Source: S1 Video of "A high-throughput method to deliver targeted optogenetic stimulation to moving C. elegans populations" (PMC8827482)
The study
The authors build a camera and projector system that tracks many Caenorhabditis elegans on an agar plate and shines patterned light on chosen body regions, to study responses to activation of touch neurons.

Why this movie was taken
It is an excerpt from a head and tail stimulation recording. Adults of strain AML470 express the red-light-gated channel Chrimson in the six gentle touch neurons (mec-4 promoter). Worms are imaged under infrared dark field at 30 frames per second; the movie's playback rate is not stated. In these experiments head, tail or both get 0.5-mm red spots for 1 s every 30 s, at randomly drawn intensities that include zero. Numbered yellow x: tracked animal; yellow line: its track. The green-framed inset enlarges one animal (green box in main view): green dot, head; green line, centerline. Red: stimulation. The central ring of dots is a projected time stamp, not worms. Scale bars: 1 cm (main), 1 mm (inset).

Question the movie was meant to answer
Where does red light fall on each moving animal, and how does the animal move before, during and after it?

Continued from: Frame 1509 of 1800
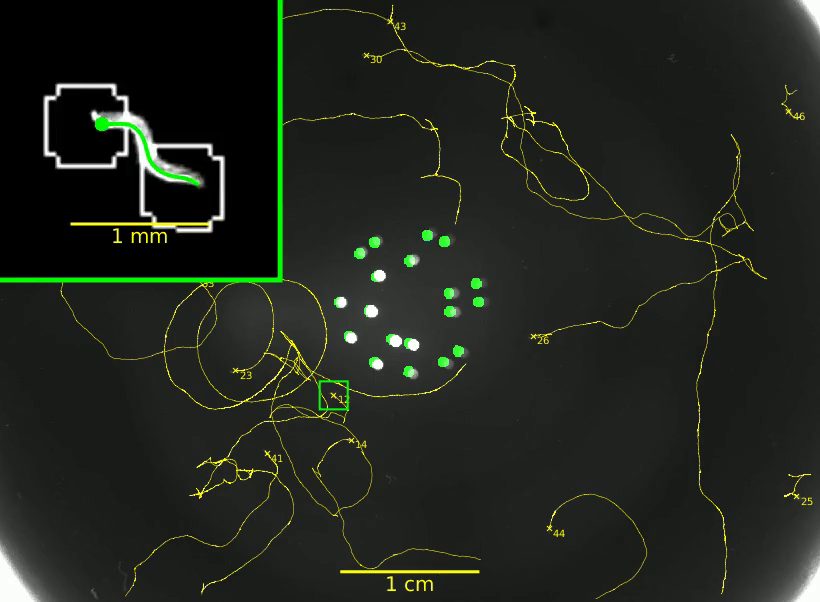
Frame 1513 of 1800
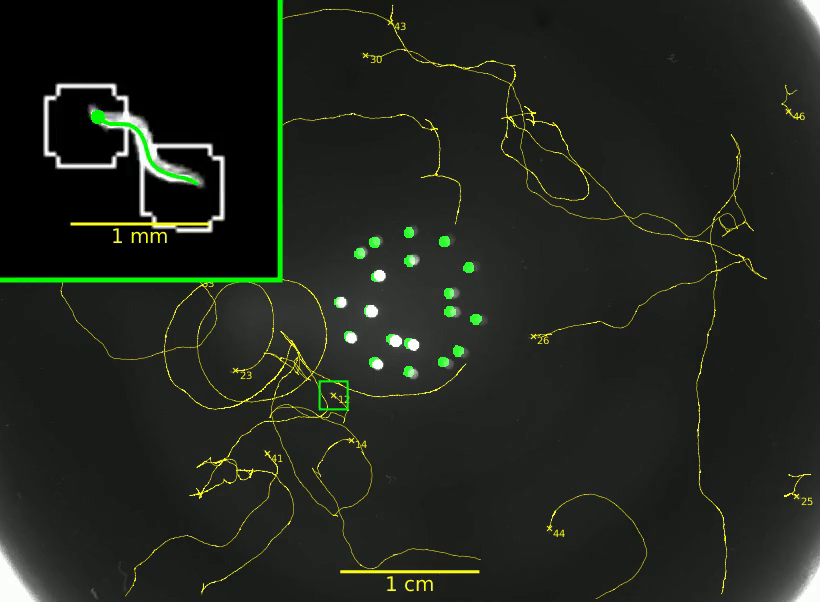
Worm 12 continues its forward head sweep with no red light visible on either end, so this movement belongs to the ongoing crawl rather than to a touch response. The nose swings about 0.06 mm farther to the side it was already bending toward, while the mid-body bend and tail stay nearly fixed. The interval is only 0.13 s, consistent with head and neck motor neurons leading a new bend that has not yet travelled tailward. There is no pause or backing.

Both targeting outlines remain in place, and the head moves within its own outline, so anterior and tail touch neurites are still separately targeted, with part of the mid-body between them. In the earlier trial, light appeared to follow the outline after a short lag, so red may still arrive. If it does not, this is probably a zero-intensity trial, giving an in-run control for the earlier two-ended pulse. The other animals show no clear change.

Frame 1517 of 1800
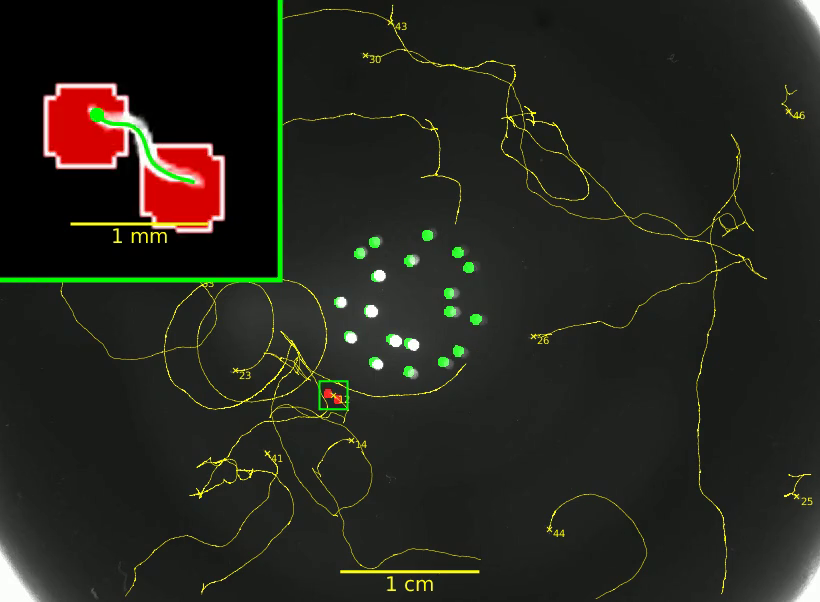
Chrimson drive now reaches both ends of worm 12 during a forward run, so the circuit faces opposing commands. Red fills both outlines within two frames and looks similarly bright at head and tail, unlike the first trial's weaker head light. My suggestion of a zero-intensity trial was therefore wrong.

The anterior touch neurites and the PLM neurites are probably both depolarising, pushing AVD/AVA toward reversal and PVC/AVB toward forward travel, while mid-body lies between the spots. Yet the posture barely changes: the nose shifts only about 0.015 mm farther along its existing sweep and the bends stay in place, with no clear stop or backing.

This is at most about 0.1 s of light. From other work, Chrimson opens within milliseconds, but touch-evoked reversals usually take a few hundred milliseconds or more to appear, so the outcome cannot be judged yet. The stronger head drive and ongoing run should favour reversal more than last time.

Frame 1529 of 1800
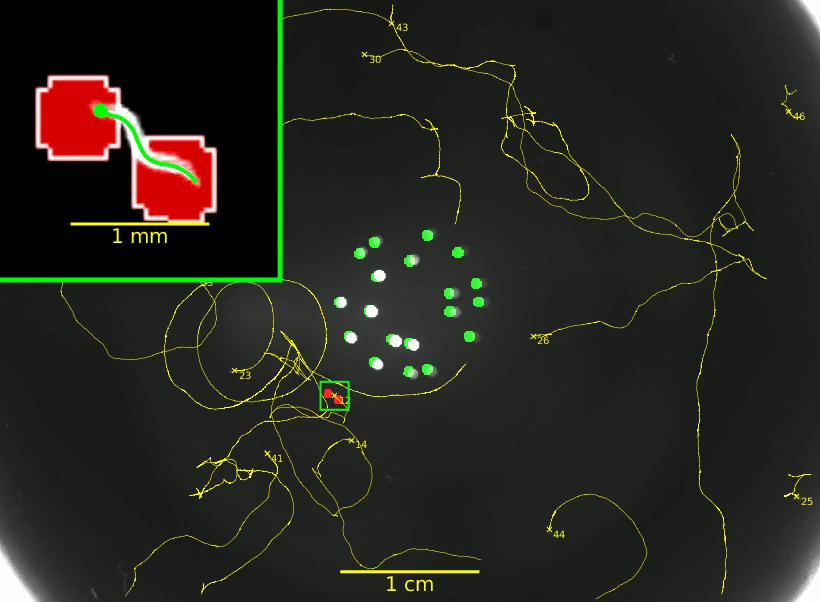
Worm 12 begins backing during its two-ended Chrimson pulse, so head drive now appears to outweigh tail drive. The head finishes a small forward sweep, then head and tail both shift about 0.1 mm tail-first relative to the spots, which seem to stay put on the plate. The head end straightens while the tail curls into a new bend, as expected when a reversal wave starts at the rear. Backing appears roughly 0.2–0.3 s after light onset, at about 0.3–0.4 mm/s, much faster than the preceding run.

Anterior touch neurons are probably recruiting AVD/AVA and A-type motor neurons, suppressing AVB-supported forward drive despite PLM input. This matches the prediction from the stronger head light and ongoing run, and contrasts with the uninterrupted turn in the first trial. Since both light balance and behavioural state differed, the cause is unresolved. Chance remains possible because worm 12 also reversed unlit, but the close timing favours a response. The other animals show no clear change.

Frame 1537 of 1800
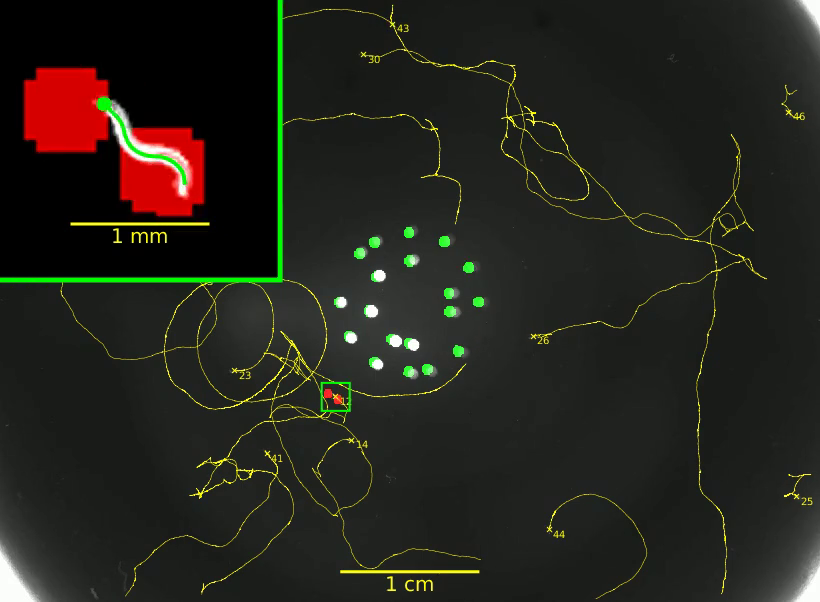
Worm 12's reversal is now established: the reversal circuit keeps driving the body tail-first while both ends are lit. The head and mid-body retreat about 0.1 mm relative to the fixed spots in 0.27 s, roughly 0.4 mm/s, similar to the initial backing speed. The main rear bend stays nearly still on the plate while the body slides back through it, so it moves headward along the worm, as expected of a reversal wave. The tail tip curls further and the head straightens, probably as A-type motor neurons build the next bend from behind.

Backing also changes the sensory input. Only the nose remains inside the head spot, while the tail spot covers more than half the body. Anterior neurite exposure there has probably fallen, yet backing persists, suggesting that AVA-centred activity sustains it once begun.

The outlines briefly follow the retreat, then vanish while red stays behind, so targeting lags during fast reversals.

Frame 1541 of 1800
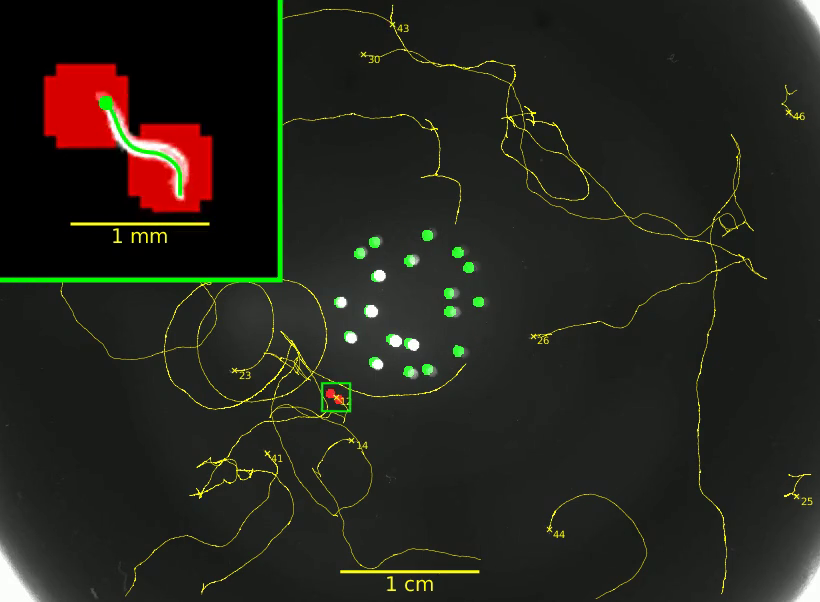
Worm 12 stays in its reversal posture while its anterior touch neurons regain most of their light. Within two frames the head spot shifts about 0.15 mm tailward, catching up with the retreating animal. It now covers the front third or so instead of only the nose, while the tail spot still covers more than half the body and the two nearly meet. Chrimson drive to the anterior neurites has therefore probably risen again, reinforcing AVD/AVA, while PLM remains lit.

The head straightens slightly and the last part of the tail lengthens beyond its bend, consistent with a wave still entering from the rear. Only 0.13 s has passed, and the view recentres on the animal, so I cannot tell whether it speeds up or slows.

The spots are thus refreshed during the pulse, not fixed on the plate as I wrote. Because the drop in head light was brief, it is only weak evidence that AVA activity sustains backing without sensory drive.

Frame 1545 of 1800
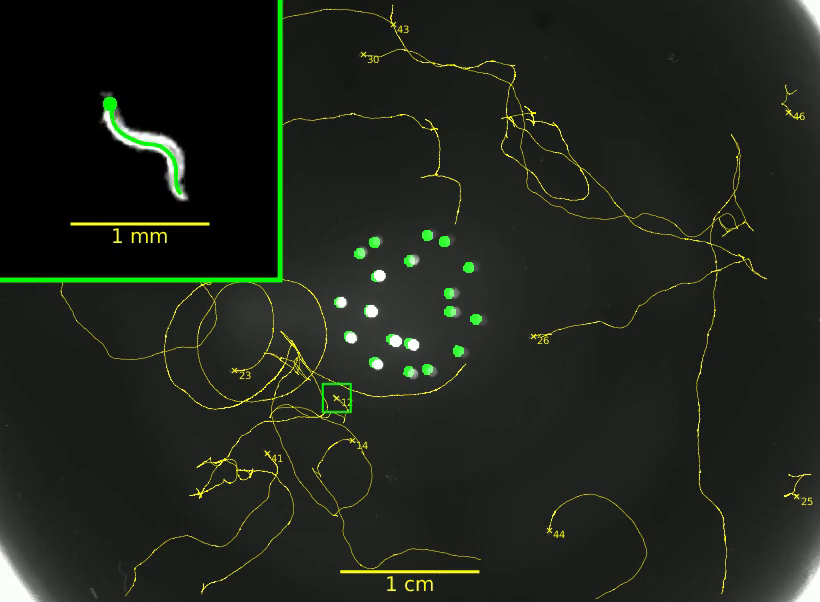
Worm 12 keeps reversing after its Chrimson drive ends, so the backward command persists at least briefly without light. Red disappears from both ends within one frame, about 0.9 s after onset, matching the planned 1 s pulse. Over the next 0.1 s, the bend behind the head moves closer to the nose and the rear bend also shifts headward along the body. The tail tip begins to flare the opposite way, as expected if A-type motor neurons are starting the next backward wave from behind. The body also seems to shift roughly 0.1 mm tail-first on the plate, though the recentring view makes speed uncertain.

Chrimson current should be fading, but touch-neuron calcium and AVA-centred activity can outlast it. This short interval cannot separate lingering sensory drive from a self-sustained reversal. Unlike the first pulse, which ended with the forward turn intact, this one ends with backing under way. The other animals show no clear change.

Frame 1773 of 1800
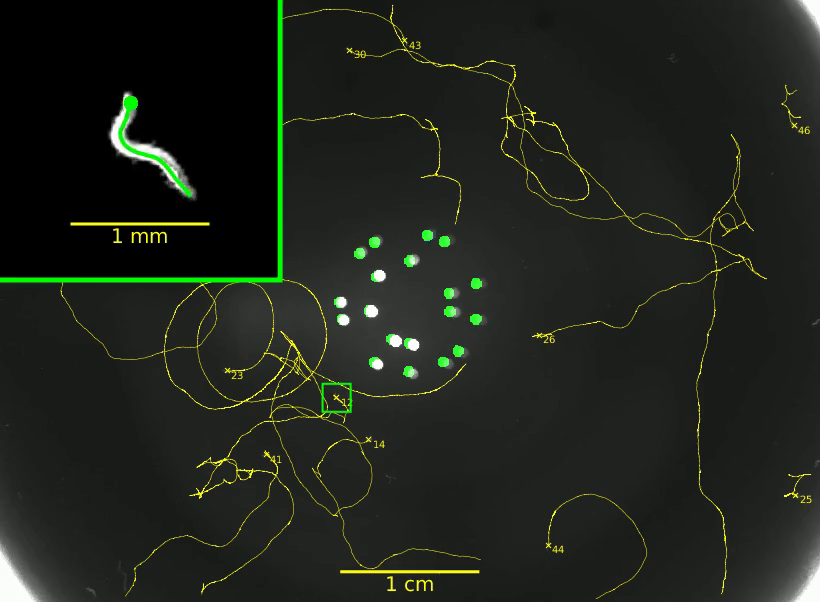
Worm 12 ends its light-associated reversal within a few seconds and resumes forward crawling without an omega turn. Its centre backs a further 0.55 mm or so until roughly 2.5 s after light-off, about 0.85 mm in all since the light came on, so reversal drive outlasts Chrimson current. Bends then pass tailward again, and it crawls back at about 0.12 mm/s, near baseline, to almost the same place and a similar heading. AVA activity probably fell and AVB regained control without strongly recruiting the turning neurons. From other work, touch-evoked reversals often, but not always, lead into an omega turn (PMC8932558). Its unlit reversal was only slightly longer, about 1 mm, and did end in one, so length alone is a weak explanation.

Worms 23 and 30 are lit only at their trailing ends, with the other end targeted without light. Both were already moving and both keep going, worm 30 slightly slower at first (about 0.10–0.15 mm/s). PLM drive is compatible with this, but neither animal visibly accelerates.

Worm 26 is weakly lit on its leading end only and ends about 0.4 mm back along its track, but most of that backing precedes the light. Unlit travel remains large: worms 14, 43 and 44 each cover over 1 mm.

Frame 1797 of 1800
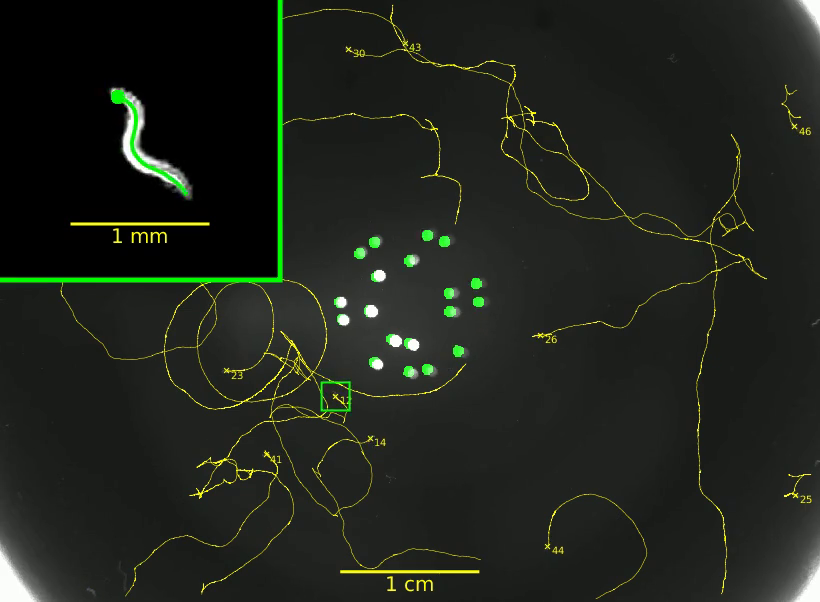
Worm 12 stays in its forward run about 8 s after its second Chrimson pulse ended, so the touch-linked reversal has left no visible change in its crawling mode. In 0.8 s the head swings from nearly straight ahead to one side, forming a new bend behind the nose. The opposite bend ahead of mid-body slides tailward, and the centre advances roughly 0.1 mm. That is near the baseline pace, as expected if AVB-supported B-type motor neurons are again carrying head bends down the body. The fitted centreline briefly stops short of the nose, a tracking error rather than a head withdrawal.

No red light reaches any animal. Worms 14 and 43 move about 0.15–0.2 mm. Worm 30 moves about 0.1 mm, close to its pace before its tail-end pulse, while worm 26 shifts about as far.

Worm 12's two pulses thus gave different outcomes: an uninterrupted turn, then a brief reversal from a run. This fits turn-dependent gating, but the first pulse was dimmer at both ends, with the head light displayed at about a quarter and the tail light at about half of the second pulse's brightness, which leaves that unproven.

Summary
Six gentle touch neurons feed the worm's crawling circuit: known wiring has anterior cells favour reversal through AVD/AVA, and PLM favour forward travel through PVC/AVB. At 30 frames per second, worm 12 first ran forward unlit at about 0.12 mm/s (0–8 s), then made steep turns. Chrimson drive at both ends, at about 21 s, arrived mid-turn and did not visibly interrupt it; a faster run of about 0.27 mm/s followed. Unlit, it later turned again, backed about 1 mm (by 34 s) and reoriented through an omega turn (by 40 s). A second, brighter two-ended pulse at 50.6–51.5 s reached it during a forward run. It began backing within about 0.3 s, backed about 0.85 mm in all until about 2.5 s after light-off, then resumed forward crawling without an omega turn. Nearly every other tracked animal was also pulsed, from 0.4 s onward. Light at both ends usually stopped or reversed animals under way, tail-end light left them crawling, and worm 44 backed from head-end light but crept on through a zero-intensity trial.

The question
The movie answers this fairly well. Each stimulus targets both head and tail, and either spot can be at zero intensity. For worm 12, placement is clear in both pulses (frames 613–637 and 1516–1541); spots lag the moving body and are refreshed, so the lit neurites change as it moves. It kept turning through the first pulse and ran afterwards; it ran before the second, backed during and after it, then ran again. For the other animals, head and tail must be inferred from travel direction. Of ten two-ended pulses on animals already under way, excluding those turning or retreating, nine were followed by a stop or backing (worms 40, 41 twice, 14 twice, 46, 23, 30 and 12); only weakly lit worm 43 carried on. Only about 6% of comparable unlit moments showed such a stop. All four tail-only pulses (43, 33, 23, 30) left forward travel going without clear acceleration. Worm 26's retreats began before both its pulses, so they are not clear responses. Head-only and zero-intensity trials are too few to establish rates.

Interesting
1. The turning worm ignored a pulse, but the running worm reversed. Turning circuitry is known to gate touch input (PMC10617738, PMC11460506), but the first pulse was dimmer, at about a quarter (head) and half (tail) of the second's displayed brightness. Confidence is low to moderate. Deliver equal intensities, including zero, during runs and turns, with and without turning neurons silenced.

2. Two-ended light often produced a pause rather than a full reversal, and worms 40, 23 and 30 stayed still for about 5 s or more. Anterior touch drive alone raises both pauses and reversals, while posterior drive does not (PMC6435754). Here tail drive may cancel part of the reversal command without restoring forward crawling. The stops are clear; that mechanism is a guess. Compare head-only with head-plus-tail light at matched head intensity, then repeat with PLM ablated.

3. Backing in worm 12 outlasted light by about 2.5 s, although Chrimson closes quickly. This could reflect lingering touch-neuron calcium or self-sustained AVA activity. Persistence is clear here; its source is a guess. Image calcium in both cell types after light-off, and inhibit AVA optogenetically at that moment.

